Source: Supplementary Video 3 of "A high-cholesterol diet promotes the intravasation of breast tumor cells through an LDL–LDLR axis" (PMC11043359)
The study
The authors feed mice a normal or high-cholesterol diet and look for breast tumor cells in the blood. In culture, they test how LDL affects the behaviour of tumor cells with endothelial cells.

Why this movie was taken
It belongs to the 3D Matrigel co-culture assay. Human umbilical vein endothelial cells (HUVECs) and GFP-expressing breast tumor cells (probably human MDA-MB-231) are plated together on Matrigel, 4 endothelial cells per tumor cell. In this assay tumor cells are pre-treated for 6 h with LDL (100 µg/ml) or control solution, which is also present during co-culture; which condition is filmed is not stated. Green is GFP (tumor cells). Red is not explained; it probably marks the endothelial cells. Single panel, widefield fluorescence, 13 frames. The assay is normally read at 16 h; frame interval and scale are not given.

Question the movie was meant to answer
How do the tumor cells and endothelial cells position themselves relative to each other over time on Matrigel?

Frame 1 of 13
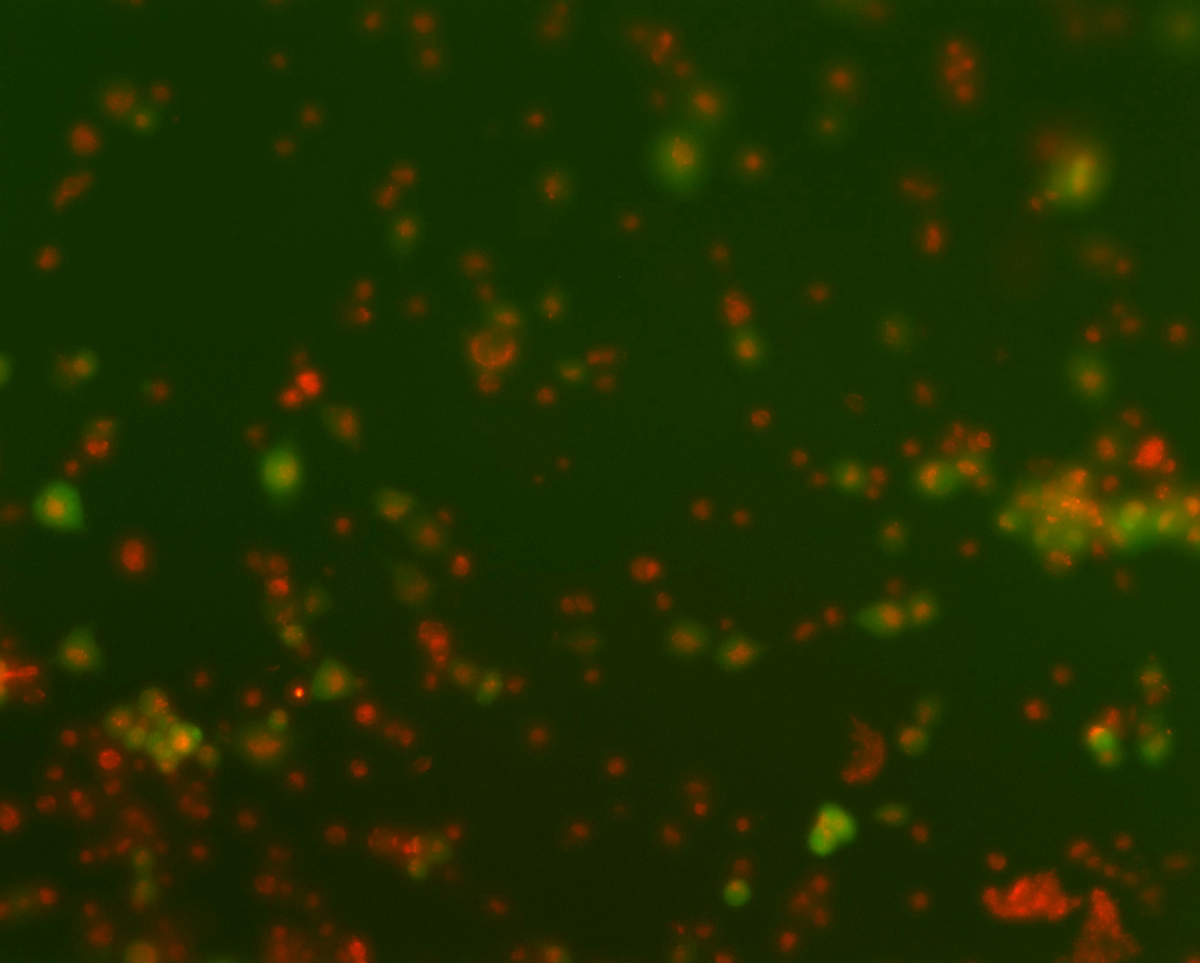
Two cell populations share a laminin-rich basement membrane gel here: endothelial cells and GFP-expressing breast tumor cells, seeded at about four to one. In other Matrigel assays, HUVECs grip the matrix through integrins, pull on it, elongate and link through VE-cadherin junctions into cords within hours. Tumor cells can migrate to such cords, adhere to them or disrupt them. The experiment asks how the two cell types arrange themselves, and whether LDL loading of the tumor cells changes that; which condition this is remains unknown.

The co-culture looks early, before any network has formed. Most cells carrying the second label, presumably endothelial, are still small, round and scattered singly or in short rows, with no continuous cords between them. Most GFP-positive tumor cells are rounded too, though a few have tapered edges, suggesting they have begun to attach and spread. Contact between the populations already exists: several tumor cells have labelled neighbours against them, one large mixed aggregate has formed, or was seeded as a clump, and a smaller tumor cluster at lower left borders a crowd of second-label cells. Essentially every GFP-positive cell also carries the second signal, so overlying endothelial cells are unlikely to explain it everywhere, and its strength relative to GFP varies several-fold between cells, which argues against simple bleed-through. The second label alone therefore cannot mark a cell as endothelial; only the cells without GFP are good candidates.

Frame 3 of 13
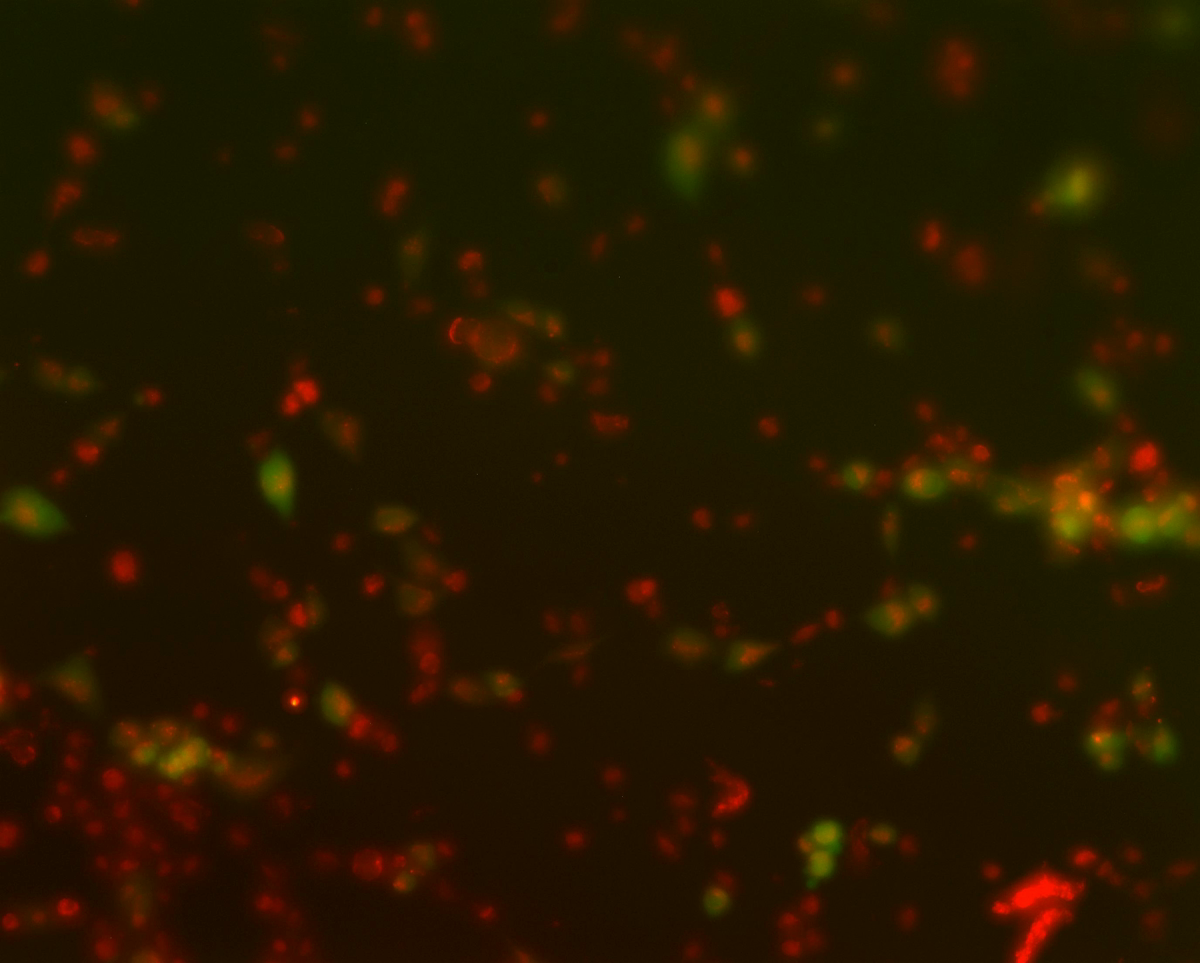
The tumor cells are gripping the gel and polarising, while most cells carrying only the second label remain round and have not formed cords. Several GFP-positive cells have drawn out into spindles or teardrops, and one at the edge of the field has moved outward along its new long axis. A nearby second-label cell drifts the same way about half as far, so part of that motion may be carried by the gel. The shapes suggest actin-driven protrusion with integrin-based traction. Another tumor cell now abuts a short row of second-label cells, though a single contact does not show attraction.

The groups are tightening too. The large mixed aggregate has a more compact core and a clearer bridge of cells to the neighbouring tumor cells, while the smaller tumor cluster has closed up against an adjacent cell. Cell adhesion and contractility probably drive this, perhaps with local gel deformation. The irregular second-label sheets folded abruptly, so they may be loose material rather than contracting endothelium.

The second signal stays inside tumor cells that move or reshape, which favours an internal label, such as a dye taken up by both cell types, over overlying endothelial cells.

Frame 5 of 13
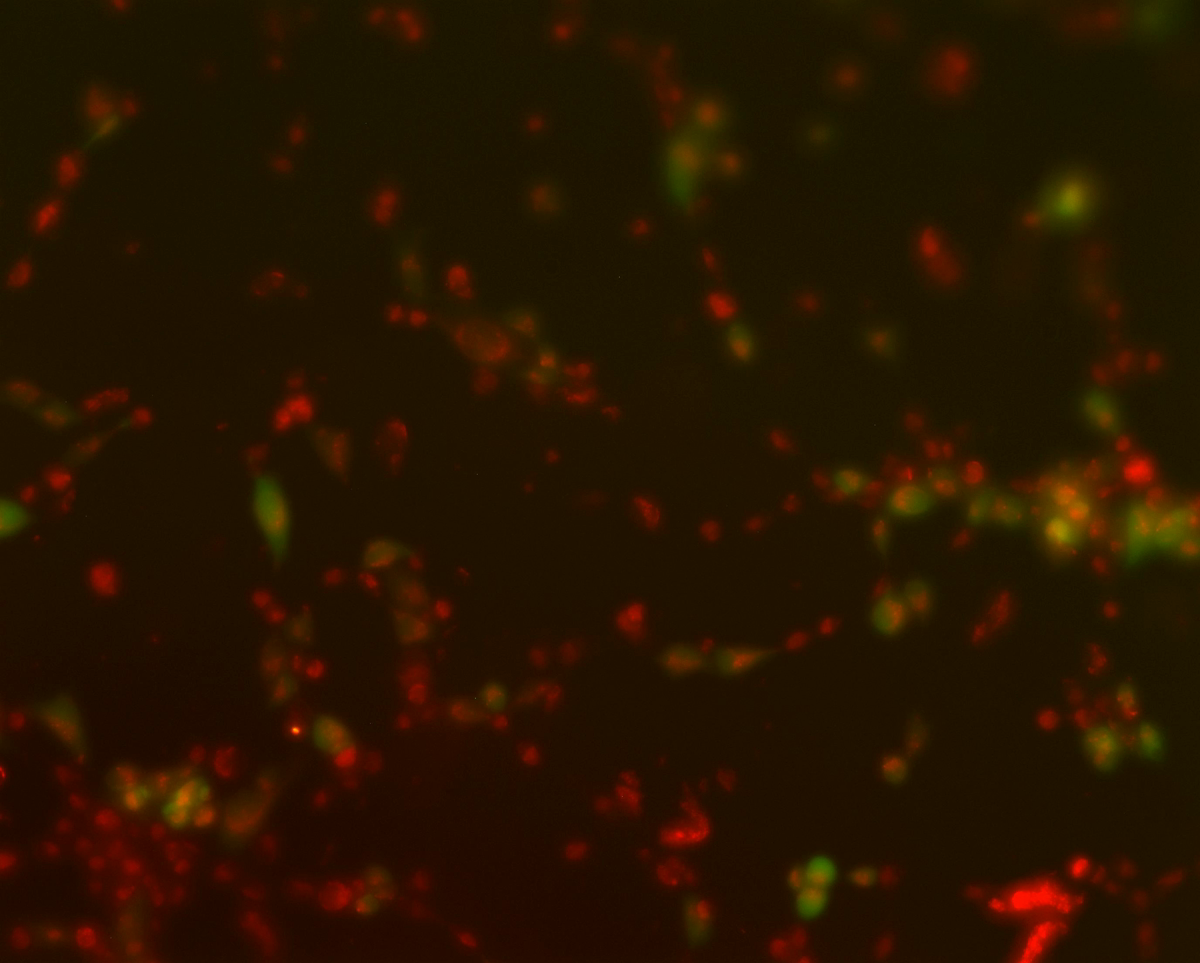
The two populations are starting to line up into mixed chains, the first hint of cord-like order, though no closed network exists. Two tumor cells in the lower middle have drawn into one file with two second-label cells, and a spindle cell near the left edge now stretches a thin process to a second-label neighbour. A looser diagonal string has gathered around the large central cell. Protrusion and cell-cell adhesion probably build these links, perhaps guided by tension in the gel; directed attraction is unproven.

Contacts also loosen. The lower-left tumor cluster splits into two lobes and its spindle neighbour swings away, so the earlier tightening there did not persist.

Cells toward the left and lower edges shift together with their neighbours, and by several times more than those at upper right, suggesting that they ride on deforming or settling gel. In other Matrigel cultures, HUVECs and carcinoma cells move together with the gel as they remodel it (PMC6834294). A few elongated second-label bodies jump much farther and are probably unattached.

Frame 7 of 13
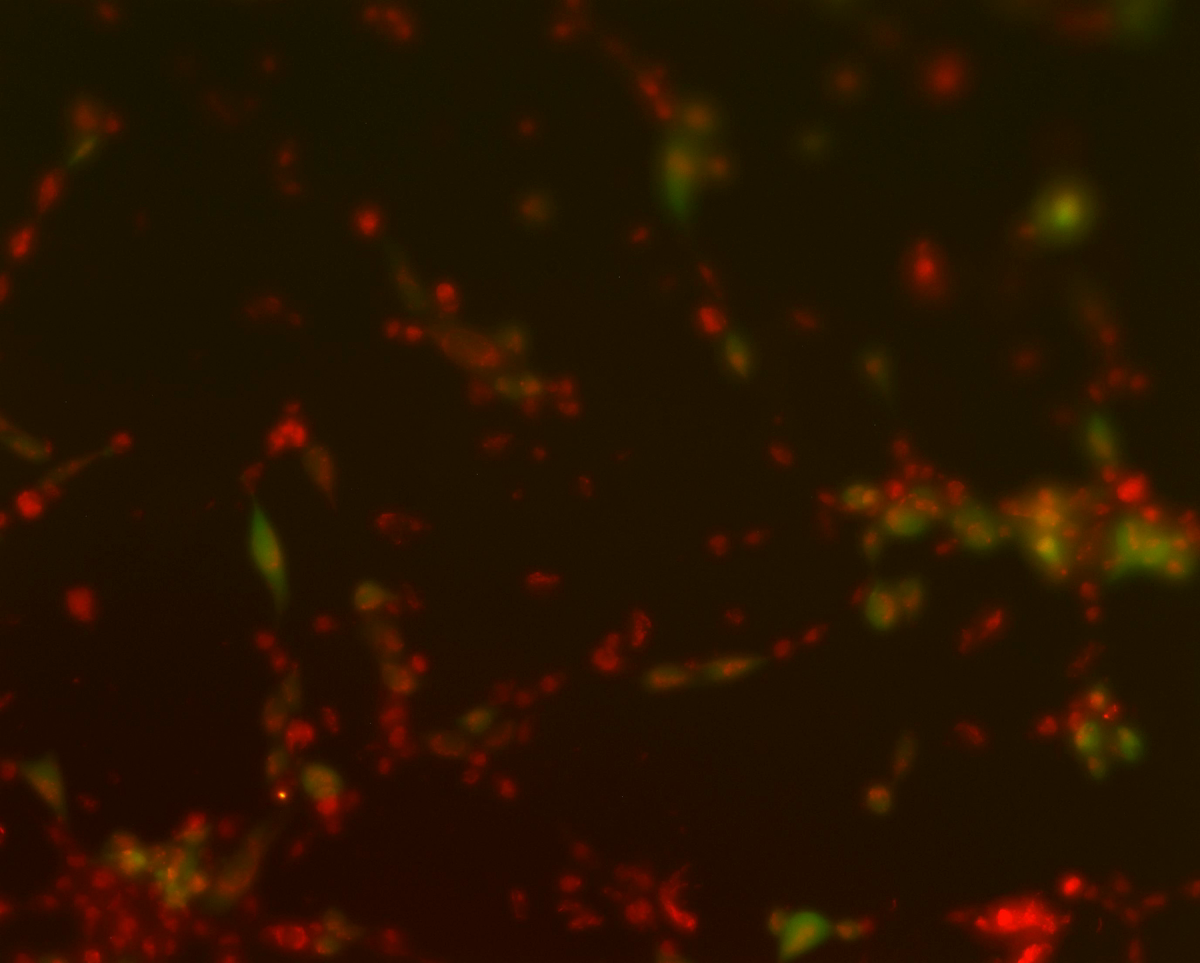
The gel and its cells now seem to be under directional tension, and tumor cells are lengthening within the mixed chains. Whole neighbourhoods move together in both steps, but those on the right go less than half as far as those at lower left, where a dense group of second-label cells sits. Displacement grows in that direction, so the layer the cells sit on is probably stretching and not merely drifting, although nothing labels the gel itself; contractile cells there or beyond the field could be pulling it, and detaching or settling gel would look similar.

The two lower-middle tumor cells have changed from plump neighbours into a thin, end-to-end pair, and second-label cells now form a broken arc to its left. The bright left spindle has lengthened and narrowed in line with a file of cells below it, while its upper tip touches the arm of a small second-label group above. Local stretch and active actin-driven elongation could both contribute.

Elsewhere cells gather. Tumor and second-label cells in the loose lower-right group draw into a tighter mixed clump. Near the bottom edge, three rounded tumor cells have merged into one angular mass, suggesting spreading and stronger adhesion. Links remain discontinuous, so this is alignment without a closed network.

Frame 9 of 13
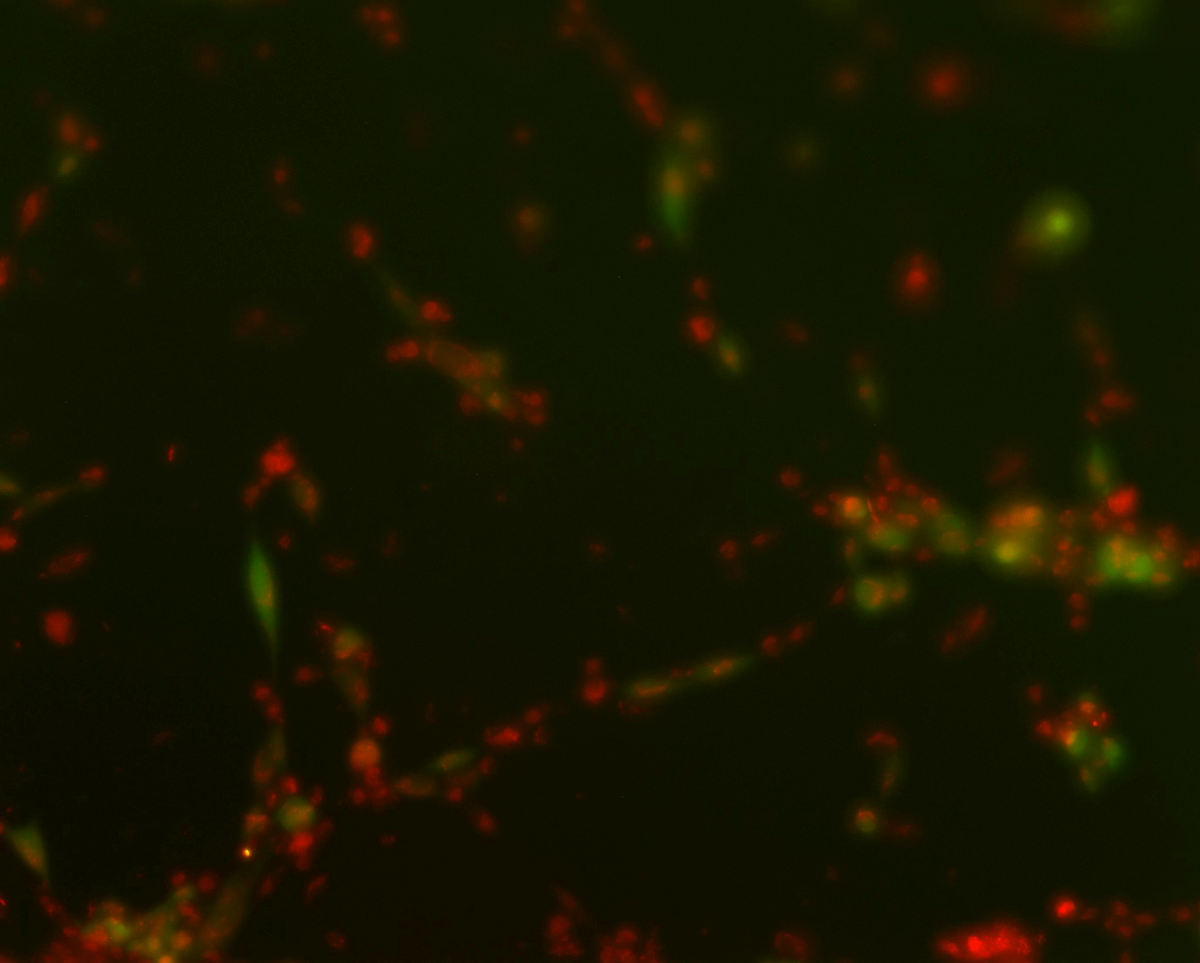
The tumor and second-label cells are joining separate strings into longer mixed cords, and one now looks like a load-bearing link. The two lower-middle tumor cells stretch further, second-label cells have moved into line at their left end, and the former broken arc has become a nearly straight file running from the left-hand cells almost to the large right aggregate. Cells at the left end of the pair and in the aggregate shift downward, yet the right end of this pair barely does. Motion passively carried by stretching gel should be smoother, so tension along adherent cells probably helps, though differences in depth could contribute.

Elsewhere the cells draw together. The upper-left-centre string shortens, mostly as its right end moves in, and a tumor doublet rises toward the aggregate while the aggregate sinks to meet it, suggesting actomyosin contraction through cell contacts.

One contact opens. The left spindle's upper tip, which touched the second-label arm above it, separates from it in the first step and stands clear by the second, while its lower process approaches the file below. A weak adhesion giving way under tension is a likely cause.

The lower-left group keeps moving outward, and the angular tumor mass has left the field. Gaps remain, so the mesh is still incomplete.

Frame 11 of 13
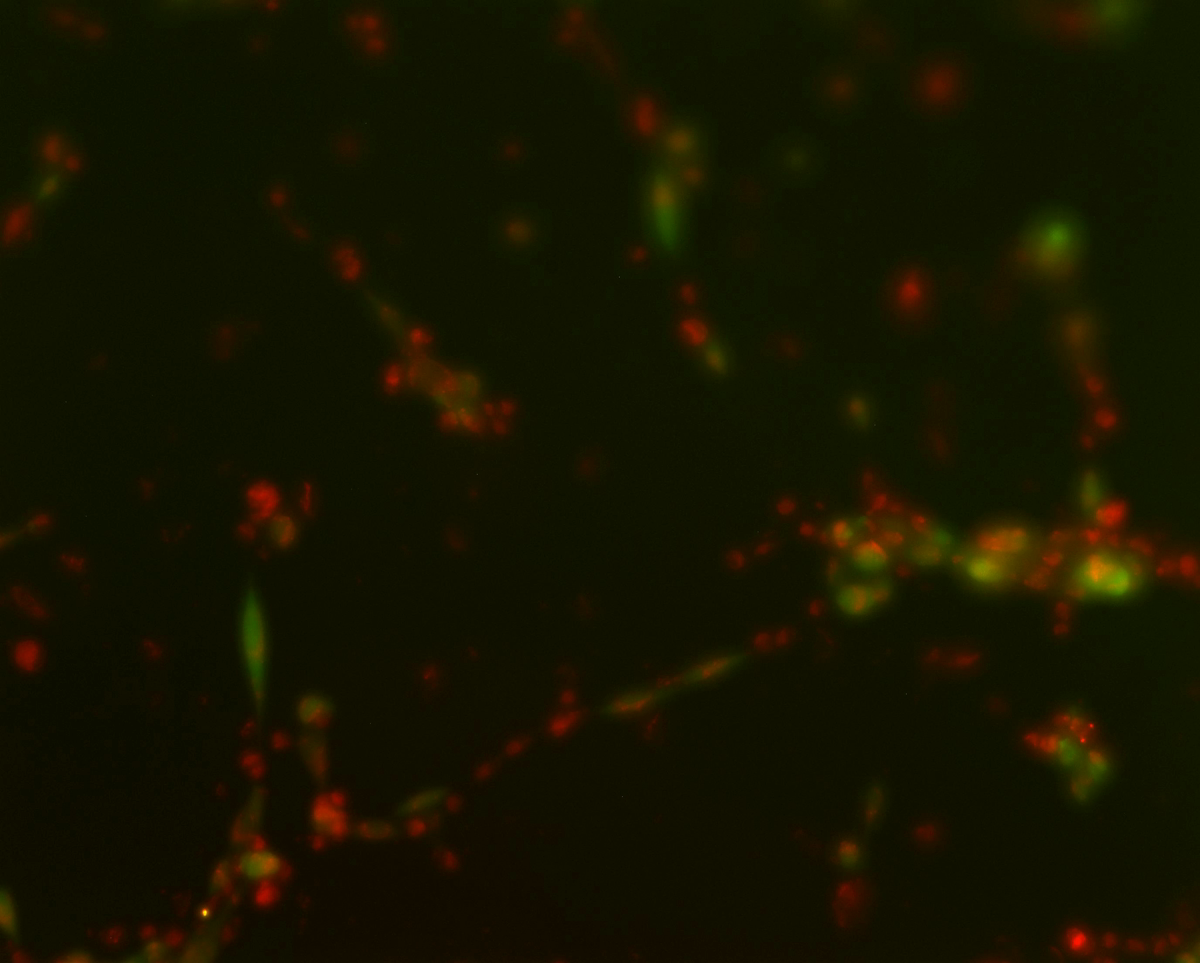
The mixed cord is being stretched and drawn into single file, with tumor cells built into its length. Its lower-left end moves away steadily through both steps, roughly three times as far as the bead nearest the aggregate or more, so the cord lengthens by about 6%; the second-label cells that lay in small clumps now form spaced beads between the tumor cells. That strengthens the case for load-bearing adhesion, though stretching gel could also lengthen and straighten the cord.

Elsewhere, links shorten. The separate diagonal string contracts further, and the aggregate's upper cells close down onto the tumor doublet, which sinks little. This fits actomyosin contraction, although vertical movement could change apparent spacing. The small group above the left spindle folds up: its arm is drawn in and its teardrop-shaped tumor cell rounds, as expected if the lost contact had been holding it stretched.

A file of cells now runs from the aggregate toward the round tumor cell at upper right, partly because a blurred body has become visible there; that tumor cell lies out of focus, so a junction could not be seen.

The left spindle's lower process nearly reaches the file below as both travel downward. The dense lower-left group is leaving the field, so what pulls there cannot be identified, and the mesh remains open.

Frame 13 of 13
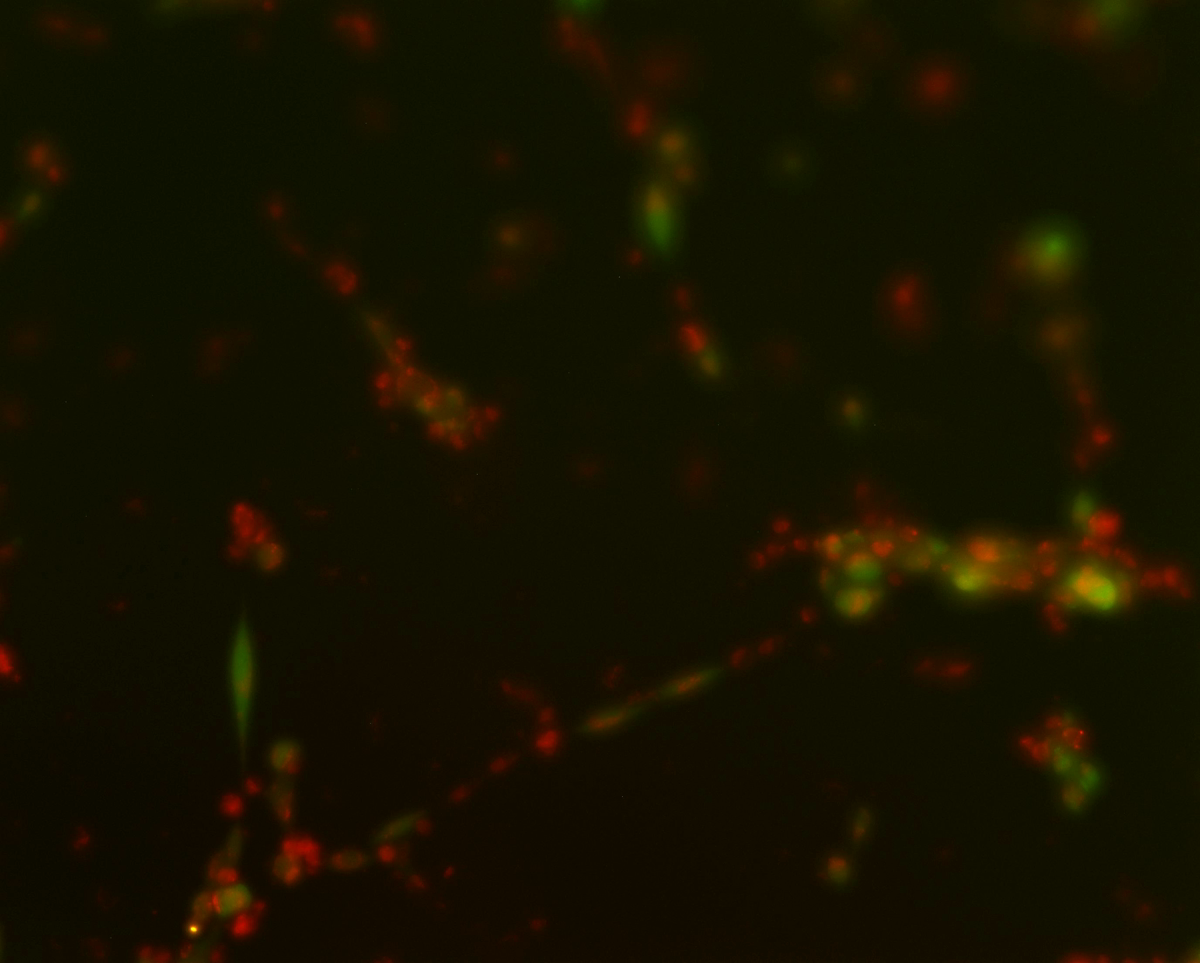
The co-culture ends as a set of mixed cords under tension, with tumor cells forming segments alongside the second-label cells. The main cord still lengthens, by about 5%, as its lower-left end moves away several times farther than the bead beside the aggregate, yet the beaded file keeps its order. The general outward motion of the field is only about half what it was in the preceding steps, so the pull or the settling of the gel is easing. Cell-matrix and cell-cell adhesions probably both bear the load.

The clearest evidence against purely passive transport comes from two small second-label cells left of the aggregate, which move in toward it through both steps while most neighbours drift the other way. They close up with two others into a short file leading into the aggregate. Contractile pulling or migration could draw them in. The separate diagonal string also keeps compacting.

The left spindle's lower process comes very close to the file below, but a join is not resolved; the group above it stays balled up and apart. The file toward the round tumor cell persists, yet gaps remain and no closed mesh forms. Tumor cells thus align with the presumed endothelial cells; without the treatment or a comparison, LDL's contribution cannot be judged.

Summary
Endothelial cells, if the cells without GFP are endothelial, and GFP-positive tumor cells assemble into cords on a soft matrix, probably through integrin traction, cell-cell adhesion and actomyosin contraction. No frame interval is given, so times are frame numbers. In frame 1 most cells are round and scattered, with some mixed contacts, one large aggregate and a smaller tumor cluster. By frame 5 several tumor cells have polarised and sit in short mixed chains, and cells toward the lower left already move farther than those at upper right, suggesting gel stretch. By frame 7 two lower-middle tumor cells have become a thin, end-to-end pair, and the lower-right group is tightening into a mixed clump. By frame 11 the pair forms part of a long, beaded file linking the left-hand cells toward the aggregate. Between frames 7 and 9 one contact, above the left spindle, opens. In frame 13 the file has lengthened further but keeps its order, the diagonal string has compacted, and the general motion has slowed by about half. Gaps remain and no closed mesh forms. Passive stretch and active contraction probably both shape the result.

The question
The movie answers this partly. The two populations begin scattered, with some contacts already present (frame 1), then gather into mixed chains and clumps (frames 5 to 9). Most tumor cells end as segments within cords or as members of mixed aggregates, not as a separate population (frames 11 and 13). A few do not visibly join: a small pair below the aggregate stays apart, and the round cell at upper right is too blurred to tell, although a file of cells approaches it. The movie cannot show whether tumor cells are attracted to endothelium, because gel may carry cells and the second label is unexplained. MDA-MB-231 cells alone can also form cords on Matrigel, more slowly than HUVECs (PMC4484441), so alignment need not depend on endothelium. Without a stated treatment or comparison, it says nothing about LDL's effect.

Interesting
1. Displacement grows toward the lower left, yet two small second-label cells beside the aggregate move toward it between frames 11 and 13. This could mean that local pulling or migration acts on top of gel strain. I am confident of the motion and moderately confident of that reading. In other Matrigel cultures, cells and gel move together, and myosin II or ROCK inhibition in carcinoma cells slows the opening of cell-free holes (PMC6834294). Beads in the gel plus such inhibitors would test it here.

2. The left spindle tumor cell touches an arm of the cell group above it in frames 5 to 7; the contact opens at frame 8 and is clear by frame 9. By frame 11 the arm has been drawn in and the group's teardrop-shaped tumor cell has rounded, as if tension were released. The spindle itself lengthens both before and after, from nearly round in frame 1 to more than four times longer than wide in frame 13. A weak link may have failed, but an actual junction was never resolved. Laser cutting, with VE-cadherin and N-cadherin imaging, could test this.

3. The second signal sits inside essentially every GFP-positive cell. In the elongated left spindle GFP fills the cell, while the second signal outlines an oval, probably the nucleus, with a brighter cap at one end. That pattern argues against simple bleed-through or a purely nuclear stain and suggests material around the nucleus, such as a dye or labelled lipoprotein taken up by both cell types; transfer from endothelium is possible but speculative. Single-label controls and confocal imaging with an endothelial marker would decide, and would secure the cell identities.

